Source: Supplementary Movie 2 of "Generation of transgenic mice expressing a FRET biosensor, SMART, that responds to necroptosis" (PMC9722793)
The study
The authors made transgenic mice that express SMART, a FRET biosensor, in many tissues, and test which forms of cell death it reports. SMART holds a fragment of the MLKL pseudokinase domain between Ypet (acceptor) and ECFP (donor). It was designed to report, as a rise in the FRET/CFP ratio, the shape change of MLKL during necroptosis.

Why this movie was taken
To test the sensor under a treatment used to induce pyroptosis, another kind of cell death. Thioglycollate-elicited peritoneal macrophages from SMART mice were primed with LPS (10 ng/mL, 4 h), then given nigericin (10 µM). Single panel, live widefield imaging with a 60x oil lens. Pseudocolour codes the FRET/CFP ratio; no colour scale is shown in the frames, but by the usual convention blue is low and red is high. The printed clock runs from 20 to 58 min, about 2 min per frame, probably counted from nigericin addition (not stated). The bar is unlabelled; bars in the matching figure are 20 µm.

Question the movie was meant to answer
What happens to the FRET/CFP ratio and to the appearance of the cells over time under this treatment?

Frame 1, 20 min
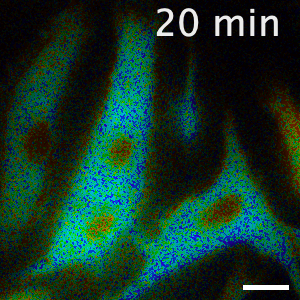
These peritoneal macrophages have been armed for inflammasome signalling. From other work, LPS acting through TLR4 raises NLRP3 and pro-IL-1β, then nigericin, a K⁺/H⁺ ionophore, drains cell potassium and activates NLRP3. Caspase-1 then cuts gasdermin D, whose pores let in ions and water and can end in membrane rupture. Necroptosis runs differently: RIPK3 phosphorylates MLKL, which changes shape and oligomerises at the membrane. SMART carries an MLKL fragment between its FRET partners to read that change, so the test is whether pyroptotic death moves the ratio too.

At 20 min, the macrophages are still spread and elongated, with tapering processes and no ballooning. They hold SMART throughout the cytoplasm, so their membranes have probably not yet opened enough to lose a protein this large. The cytoplasmic ratio is mostly low, consistent with a sensor at rest. The sensor is sparse in the oval nuclei, so their higher apparent ratio, like that of the dim cell margins, may owe more to weak signal than to MLKL conformation. The broad central cell shows two nuclei and may be binucleate, or two closely apposed cells. If the clock counts from nigericin, potassium loss may already be under way, so this is an early state rather than an untreated baseline.

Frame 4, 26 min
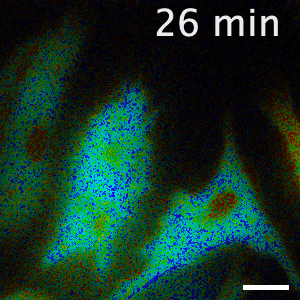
The central macrophage is giving up its spread shape. It pulls in its long upper process, slowly at first and mostly between 24 and 26 min, and its opposite tail shortens too. This looks like adhesions releasing while cortical tension draws the cell in, probably actomyosin contraction. Nigericin-driven ion loss could be weakening its hold, although ordinary tail retraction in a migrating macrophage remains possible. A thin, bulb-ended process beside it slides up against the triangular neighbour's flank at 22 min and is gone at 24 min, just as that flank gains a shoulder. It may have been drawn into or merged with that cell, though it could also have left focus. The triangular cell otherwise changes little.

SMART stays bright in the shortened central cell and its cytoplasmic ratio stays low, so the shape change comes without a clear sensor response or gross protein leakage. Smaller gasdermin pores could still be present. Its two nuclei now blend toward the cytoplasmic ratio, while the neighbours' nuclei stay distinct. Probably the cell has thickened, putting more cytoplasm above and below them in widefield, but sensor entering the nuclei cannot be excluded.

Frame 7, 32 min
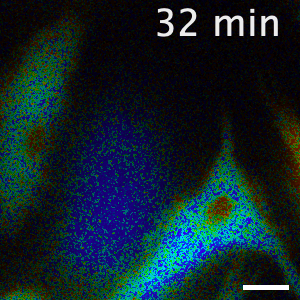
The central macrophage probably loses its membrane barrier here, and SMART's ratio collapses before most of the sensor has gone. It is still bright at 28 min, with only its lower nucleus distinct. By 30 min its ratio has dropped to the low end across the whole cell, its edges are soft and neither nucleus can be told apart, yet roughly three quarters of its signal remains; about half is left at 32 min. This steady loss suggests soluble sensor escaping. In other macrophages gasdermin pores alone do not release large cytosolic proteins, which needs NINJ1-dependent rupture (PMC12547243), so some rupture is likely. The cell's blurred, rounded remnant fits swelling out of focus, which could account for part of the dimming. The earlier retraction now looks more like a prelude to death than migration.

SMART's ratio falls rather than rises, so this death gives no necroptosis-like response. Because it falls while much signal remains, autofluorescence left in an emptied cell is a weak explanation. Quenching of the acceptor by acid or ions is possible, since YFP acceptors are pH-sensitive (PMC5607329), and so is sensor cleavage.

The neighbours keep their sensor and distinct nuclei, so death is asynchronous. The triangular cell smooths its shoulder, and the long neighbour narrows and brightens slightly, probably by contracting and thickening.

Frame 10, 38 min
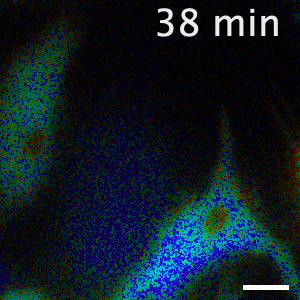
The central macrophage keeps losing sensor at a steady pace. Its signal falls from about half of the pre-collapse level at 32 min to about a quarter at 38 min, halving roughly every 5–6 min, with no nucleus reappearing and its ratio still low. A constant fractional loss fits soluble SMART draining through openings of limited size better than instantaneous emptying, with bleaching or defocus possibly contributing. No delayed ratio rise follows, so MLKL-type activation still has no support in this cell.

The triangular macrophage is now remodelling. Its upper arm thins into a narrow process while the tip stays anchored, and its nucleus shifts back toward the broad lower body. Cytoplasm is probably being drawn out of the arm by contraction, as in the central cell before its ratio collapse, although ordinary migration could do the same. It keeps its sensor and a distinct nucleus, so it has not lysed; its lower body drifts slightly toward a lower ratio, not a higher one.

The long neighbour stays intact while its lower end pulls in, and its ratio also begins to drift lower. The far-side cell recedes from view by 38 min, leaving a thin fibre trailing from its tip, which favours retraction over simple dimming.

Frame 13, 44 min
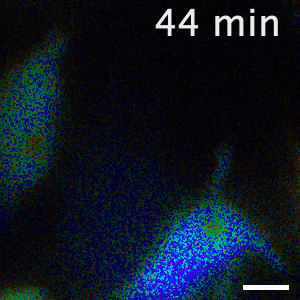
The triangular macrophage is now losing its hold on the substrate, repeating the sequence that preceded the central cell's collapse. Its upper tip, anchored until 40 min, pulls back mainly by 42 min, leaving a short, bent, blunt stub by 44 min. The opposite arm also thins and shortens, so release at two ends favours whole-cell contraction over migration. Actomyosin tension acting on failing adhesions is a probable cause.

Its nucleus grows less distinct from 42 min, as the central cell's did, probably because thickening cytoplasm overlies it, though SMART entry into the nucleus remains possible. The body stays as bright as before, so there is no gross leakage or rupture yet. Its cytoplasmic ratio drifts lower before any sensor loss, so leakage alone cannot explain the fall. The intact long neighbour drifts the same way, so this slow component need not mark dying: acceptor photobleaching or nigericin's effect on ions and pH in every cell could produce it.

The long neighbour narrows and its nucleus blurs by 44 min, a weaker version of the same shape change. The central remnant keeps fading. The far-side cell had not wholly vanished at 38 min; its faint margin now dims further.

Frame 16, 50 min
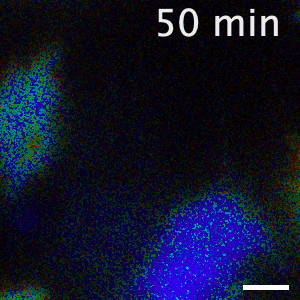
The triangular macrophage abruptly crosses into late-stage injury between 48 and 50 min. Until then it contracts gradually: its side arm shortens and the upper stub straightens into a cone, perhaps still tethered at its tip. By 50 min both have almost gone, the body is broader, blunt and rounded, and its nucleus can no longer be told apart. Cell swelling after gasdermin pores open is a plausible cause; in other pyroptotic macrophages volume rises for minutes before rupture (PMC6294780). Overlying cytoplasm or sensor entering the nucleus could hide the nucleus.

SMART's ratio drops sharply across the cell while most of its signal remains, much as in the central cell at 30 min. This step stands apart from the slow drift before it and is too abrupt for steady bleaching. It again argues against leakage plus autofluorescence as the main explanation and favours altered fluorophores, perhaps through pH or ions, or sensor cleavage. It is opposite to the expected necroptosis response.

The long neighbour retracts at both ends but keeps a trace of its nucleus and a higher ratio. It and the far-side margin look brighter at 50 min, but empty background brightens by the same quarter, so this is probably a display or illumination change and says nothing about their sensor.

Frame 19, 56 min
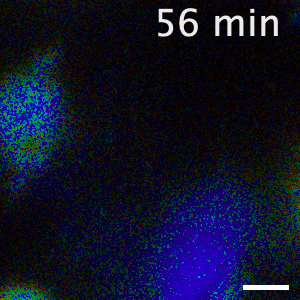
The triangular macrophage is now probably losing its membrane barrier. Its SMART signal falls by about a fifth between 50 and 56 min and its edges soften into a broad haze, leaving the brightest part in the lower body. Leakage of soluble sensor from a swelling cell fits, but defocus as the cell rounds up could account for some of the dimming. The central cell lost about half of its remaining signal in the six minutes after its own ratio drop, so this cell leaks more slowly, perhaps because its openings are fewer or smaller. The ratio had already dropped by 50 min and stays low, so the order is again ratio fall, then most of the signal loss, with no MLKL-like rise at any step.

The long neighbour may be entering the same course. Its ends narrow into short tapering processes around a rounder body, and its ratio continues its slow drift lower, most clearly by 56 min. It keeps its sensor and a faint, higher-ratio nuclear patch, so it has not lysed. The far-side cell's margin holds roughly steady, with no sign of lysis in the part that can be seen.

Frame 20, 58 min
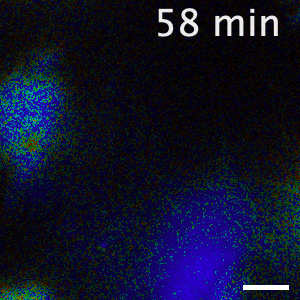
The long neighbour continues its contraction in this last interval without reaching lysis. Its lower tail shortens and its upper process becomes shorter and fainter around a rounder body, so its adhesions are probably still giving way under cortical tension. Its cytoplasm keeps most of its SMART and shows no sudden ratio fall like the triangular cell's. The higher-ratio patch at its nucleus is now smaller and more compact. Nuclear shrinkage or thickening cytoplasm closing over it could explain this, and so local a change is not evidence of MLKL activation.

The triangular macrophage changes little, dimming slightly at its soft upper edge while its lower body holds low-ratio signal. Slow leakage or defocus fits better than a second collapse.

By 58 min, two cells have probably passed into lytic injury at different times, both with a falling ratio. The movie therefore gives no sign of a necroptosis-like SMART response, although without a gasdermin or dye-entry readout it cannot itself prove pyroptosis.

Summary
From other work, LPS arms macrophages for NLRP3 signalling, and nigericin-driven potassium loss triggers it. Caspase-1 then opens gasdermin D pores, and NINJ1 can follow with membrane rupture (PMC12547243). SMART instead carries an MLKL fragment meant to report necroptosis (PMC6203740).

At 20 min the macrophages are spread, with sensor-rich, mostly low-ratio cytoplasm. The central cell retracts its long process by 26 min. Its ratio collapses between 28 and 30 min while about three quarters of its signal remains, and the sensor then drains steadily, halving every 5–6 min, probably through a ruptured membrane. The triangular neighbour repeats this later: it thins an arm by 38 min, releases its tip around 42 min, and rounds up with a sharp ratio fall between 48 and 50 min. It then blurs and dims more slowly, by about a fifth between 50 and 56 min, probably by leakage, though defocus may contribute. The long neighbour contracts and drifts toward a lower ratio but stays intact at 58 min. Death is therefore asynchronous, with retraction preceding the ratio collapse and probable lysis in both cells that reach it.

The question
The movie answers this partly. The FRET/CFP ratio does not rise in the dying macrophages; it falls, abruptly in the central cell (28–30 min) and the triangular cell (48–50 min). A slower downward drift runs through all the cells, including the intact long neighbour from about 30 min, so it may be acceptor bleaching or a general effect of nigericin. The cells retract processes and round up, and two then blur and lose SMART signal. In the paper's necroptosis movie a macrophage shown with the same kind of pseudocolour swings to a high ratio over about 10–15 min before its sensor is lost, so the absence of such a rise here is clear. Small higher-ratio patches over nuclei and dim margins are present from 20 min and do not spread. The sample is only a few cells, with no untreated baseline, ratio scale, or gasdermin or dye-entry readout, so pyroptosis itself is not demonstrated.

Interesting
1. In both dying cells the ratio drops within one two-minute interval, before most of the signal is lost. Nigericin exchanges K⁺ for H⁺, and YFP acceptors are pH-sensitive (PMC5607329), so acidification could dim Ypet; sensor cleavage is another possibility. The order is fairly clear in two cells, the cause is not. Test with direct Ypet excitation, a pH dye, a mutant sensor and immunoblots.

2. Process retraction precedes probable lysis by minutes, in two cells. In anthrax-toxin pyroptosis, macrophages were reported to stay attached until they lysed, whereas necroptotic ones detached and rounded first (PMC6294780), so the retraction here may reflect ionic stress from nigericin as much as gasdermin pores or actomyosin contraction. The order is fairly secure; the mechanism is a guess. Test with *Gsdmd*-knockout cells, NLRP3 inhibition and blebbistatin.

3. After the ratio drop, the central cell loses half its remaining signal in about six minutes while the triangular one loses about a fifth, and the long neighbour stays intact. Inflammasome timing and the size of the breach may vary separately. Confidence is low, given defocus and a field-wide brightness step at 50 min. Test with an ASC-speck reporter, dye entry, confocal stacks, and glycine or NINJ1 loss to block rupture.

